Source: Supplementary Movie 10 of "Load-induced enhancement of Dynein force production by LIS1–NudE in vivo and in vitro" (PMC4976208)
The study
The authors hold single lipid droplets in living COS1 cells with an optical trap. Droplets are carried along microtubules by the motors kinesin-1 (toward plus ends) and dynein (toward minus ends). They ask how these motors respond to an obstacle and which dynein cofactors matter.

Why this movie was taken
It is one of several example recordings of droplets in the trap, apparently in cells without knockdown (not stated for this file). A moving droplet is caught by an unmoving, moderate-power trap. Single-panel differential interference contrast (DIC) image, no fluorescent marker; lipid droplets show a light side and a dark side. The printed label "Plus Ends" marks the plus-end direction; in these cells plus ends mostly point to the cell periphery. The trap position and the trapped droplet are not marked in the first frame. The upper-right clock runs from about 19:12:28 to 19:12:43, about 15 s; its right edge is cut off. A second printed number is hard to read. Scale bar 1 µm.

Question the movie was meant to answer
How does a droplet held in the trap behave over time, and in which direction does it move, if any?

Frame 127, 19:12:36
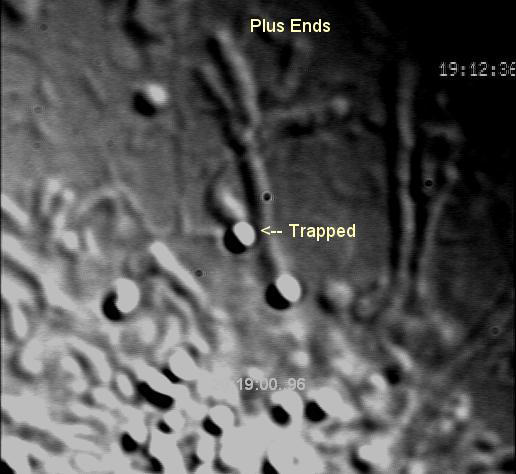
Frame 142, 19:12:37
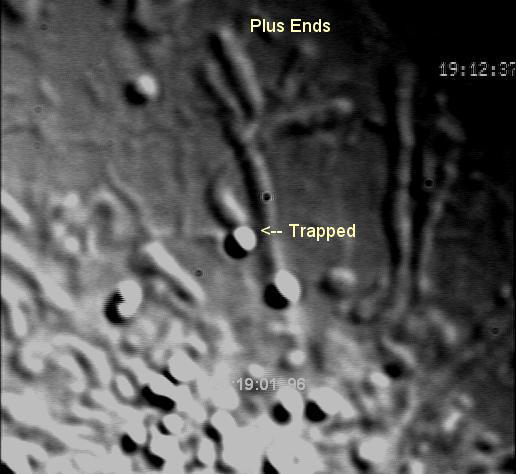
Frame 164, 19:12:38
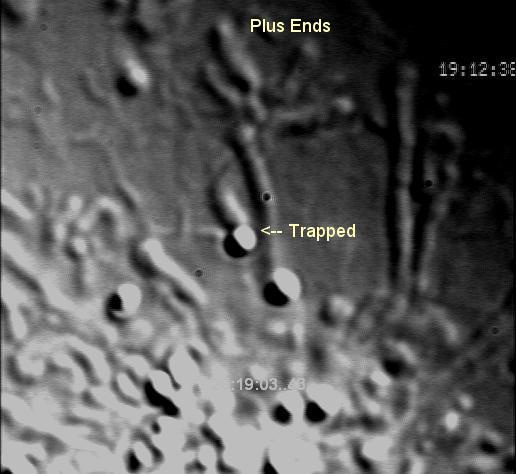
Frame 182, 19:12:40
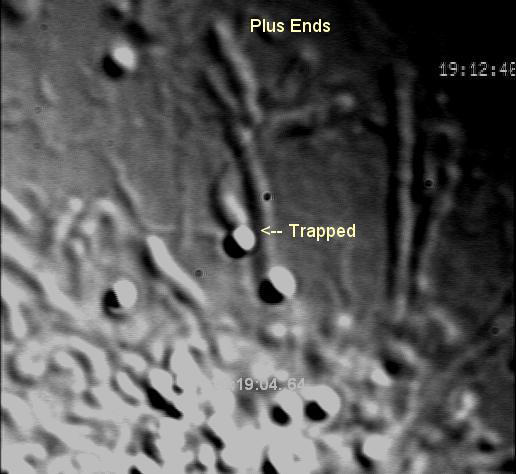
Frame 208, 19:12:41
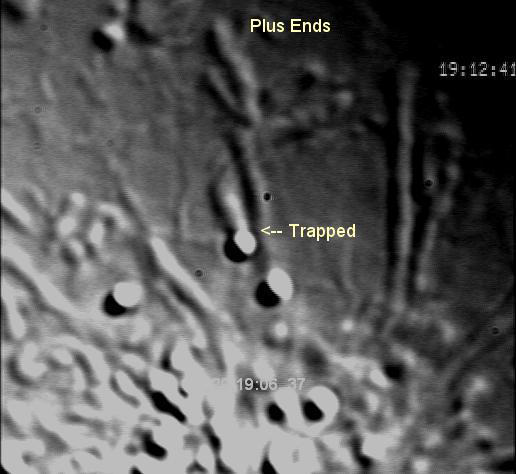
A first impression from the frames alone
The reversal builds up in retained inward shifts separated by shortening waits. The frames show about 8 s of near-stillness, a shift of about 0.15 µm toward minus ends that is kept, another of about 0.1 µm roughly 4 s later that is also kept, and the escape about 1 s after that. From general trap physics, an unopposed droplet should relax toward the trap centre, so keeping an offset for seconds suggests that something bears load between shifts. My inference is a ratchet-like dynein takeover: a team that holds, rests and advances, with more motors or longer binding each time. One series of three events could be chance, and slow remodelling of the attached strand could give the same pattern.

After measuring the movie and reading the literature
Trapped droplet holds, then creeps out
In this one recording a fat droplet held by a laser trap shifts about a tenth of a micrometre toward the cell centre, stays displaced for roughly 2.5 seconds while slipping slightly back, then creeps steadily until it escapes; it does not show the series of ever-shorter waits first described.

The missing tests come first: this clip has no force record, no trap-position record, no motor perturbation and one event. What follows describes motion; its cause is inferred.

A lipid droplet caught while moving outward stayed near the trap centre, then left toward the cell centre. The first reader saw two kept inward shifts and an escape with shortening waits, and proposed a ratchet-like dynein takeover.

One of the two shifts is a clear step. After a flat baseline (-4 +/- 6 nm) the droplet moved about 130 nm in 0.6 s from frame 130 and did not return. Camera speck and lobe centroids exclude a camera or shape artefact. A missed outward excursion of about 50 nm, frames 57-76, vanished in one frame, an example of release. Release is not always that fast: in movie s9 a return took about 1.3 s. Still, 0.8 s flat at 93 nm suggests something resisted the trap.

The series is not as described. The hold slipped from about 120 to 93 nm, and the 'second shift' is a ramp of about 70 nm/s merging into escape near frame 212. A broken line beats up to seven flat steps; finer steps are not excluded. With one hold left, shortening waits cannot be tested.

Other movies narrow the claim. A hold of 1 s or more before escape appears in 1 of 4 other wild-type movies (s5); s10 pauses for about 0.3 s, s8 and s9 ramp out. Shortening waits appear in 0 of 4. Holds also precede failed attempts in s8 and s5, and the LIS1-depleted s14 keeps offsets too before falling back. A held offset therefore does not mark coming escape or LIS1-dependent adaptation.

The simplest reading, about 60% likely, is one attempt by several dyneins that partly stalls, slips and creeps past the trap's force maximum near 200 nm. The nearest opened paper is the source: it prints partial levels in a wild-type minus-end trace (Supplementary Fig. 2a) and a shoulder before escape (Fig. 1b). Its shortening gaps lie between attempts ending in detachment, a different quantity.

One loose end: a strand ending at the droplet bowed while it was held, most around frames 124-140, and straightened only partly, hardly at all beside the droplet. Neighbouring droplets drifted too, with another time course. Force records with a labelled strand would decide.

What is new is one trace and one coincidence, not a mechanism.

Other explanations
1. Elastic push by the attached strand as main cause: about 12%. FOR: strand just above the droplet bows left by roughly 5-12 px between frames 77 and 130 while the droplet is still; the extreme falls around frames 124-140, near shift onset at 130. AGAINST: later straightening is partial and nearly absent in the row next to the droplet (234.1 to 234.7 px); the upper-row ridge sometimes jumps between ridges; bowing is slow and onset sudden; s5 holds with no obvious strand. One event.
2. Mechanical competition with a real multi-step ratchet and shortening waits: about 10%. FOR: short pauses in the ramp, steps beyond 7 untested. AGAINST: 0 of 4 other wild-type movies show it; net backward slip; broken line fits better.
3. Bulk cytoplasm or cell drift: about 9%. FOR: two deeper droplets drift the same way by roughly 80-140 nm around frames 105-150. AGAINST: they start near 105-112 and move slowly, the trapped droplet is flat until 130; they fall back while it ramps; the right-hand filament shows no jump. The speck tests the camera, not the stage.
4. Trap or imaging artefact: about 4%. FOR: disturbed frames at 20-22, 64-65, 102-103 and slightly 155 and 192; trap position not recorded. AGAINST: none at 129-139.
Remaining 5%: something else.

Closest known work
Nearest, opened: PMC4976208 (source). Same: droplets, trap, minus-end escapes, partial levels within an attempt in a printed trace, shorter gaps across attempts. Left as new: only this individual trace and the coincident strand bowing, one event each; no new mechanism.
PMC6335402 (same group 2019, passages opened): minus-end force and persistence rise over attempts and need CDK5, 14-3-3epsilon and KIAA0528; reports averages per attempt, no within-attempt ratchet in the passages read.
PMC13507173 (passages opened): collective dynein force on phagosomes by magnetic tweezers; other cargo and method.
Abstracts only: PMC5954897, PMC4752818, PMC11785820 on multi-dynein behaviour; PMC7769837 on droplet-mitochondria contacts, relevant only if the strand is a mitochondrion.

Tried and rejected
First template was misplaced; its track is discarded. Camera shift rejected (speck 2 nm). Shape or focus change rejected (lobe centroids). Step model up to 7 levels fits worse than a broken line; more levels untested. Larger frame-to-frame scatter in frames 135-164 (10 nm against 3-5 nm) is absent in the speck and a reference droplet, so it belongs to the droplet, but at 15 frames/s it cannot be assigned to motor slips. Strand and tube patch tracks beyond about 180 nm hit the search limit and were not used. Movie s5 was given the main movie's scale (no bar found). The s14 excursions were measured as distance, not split by direction. NudE/L movies and four other wild-type movies were not opened.
Corrected in this version: seven, not six, backward moves; s9 escape about 0.7 s; held offsets in failed attempts and in LIS1-depleted s14 are now counted against the reading.

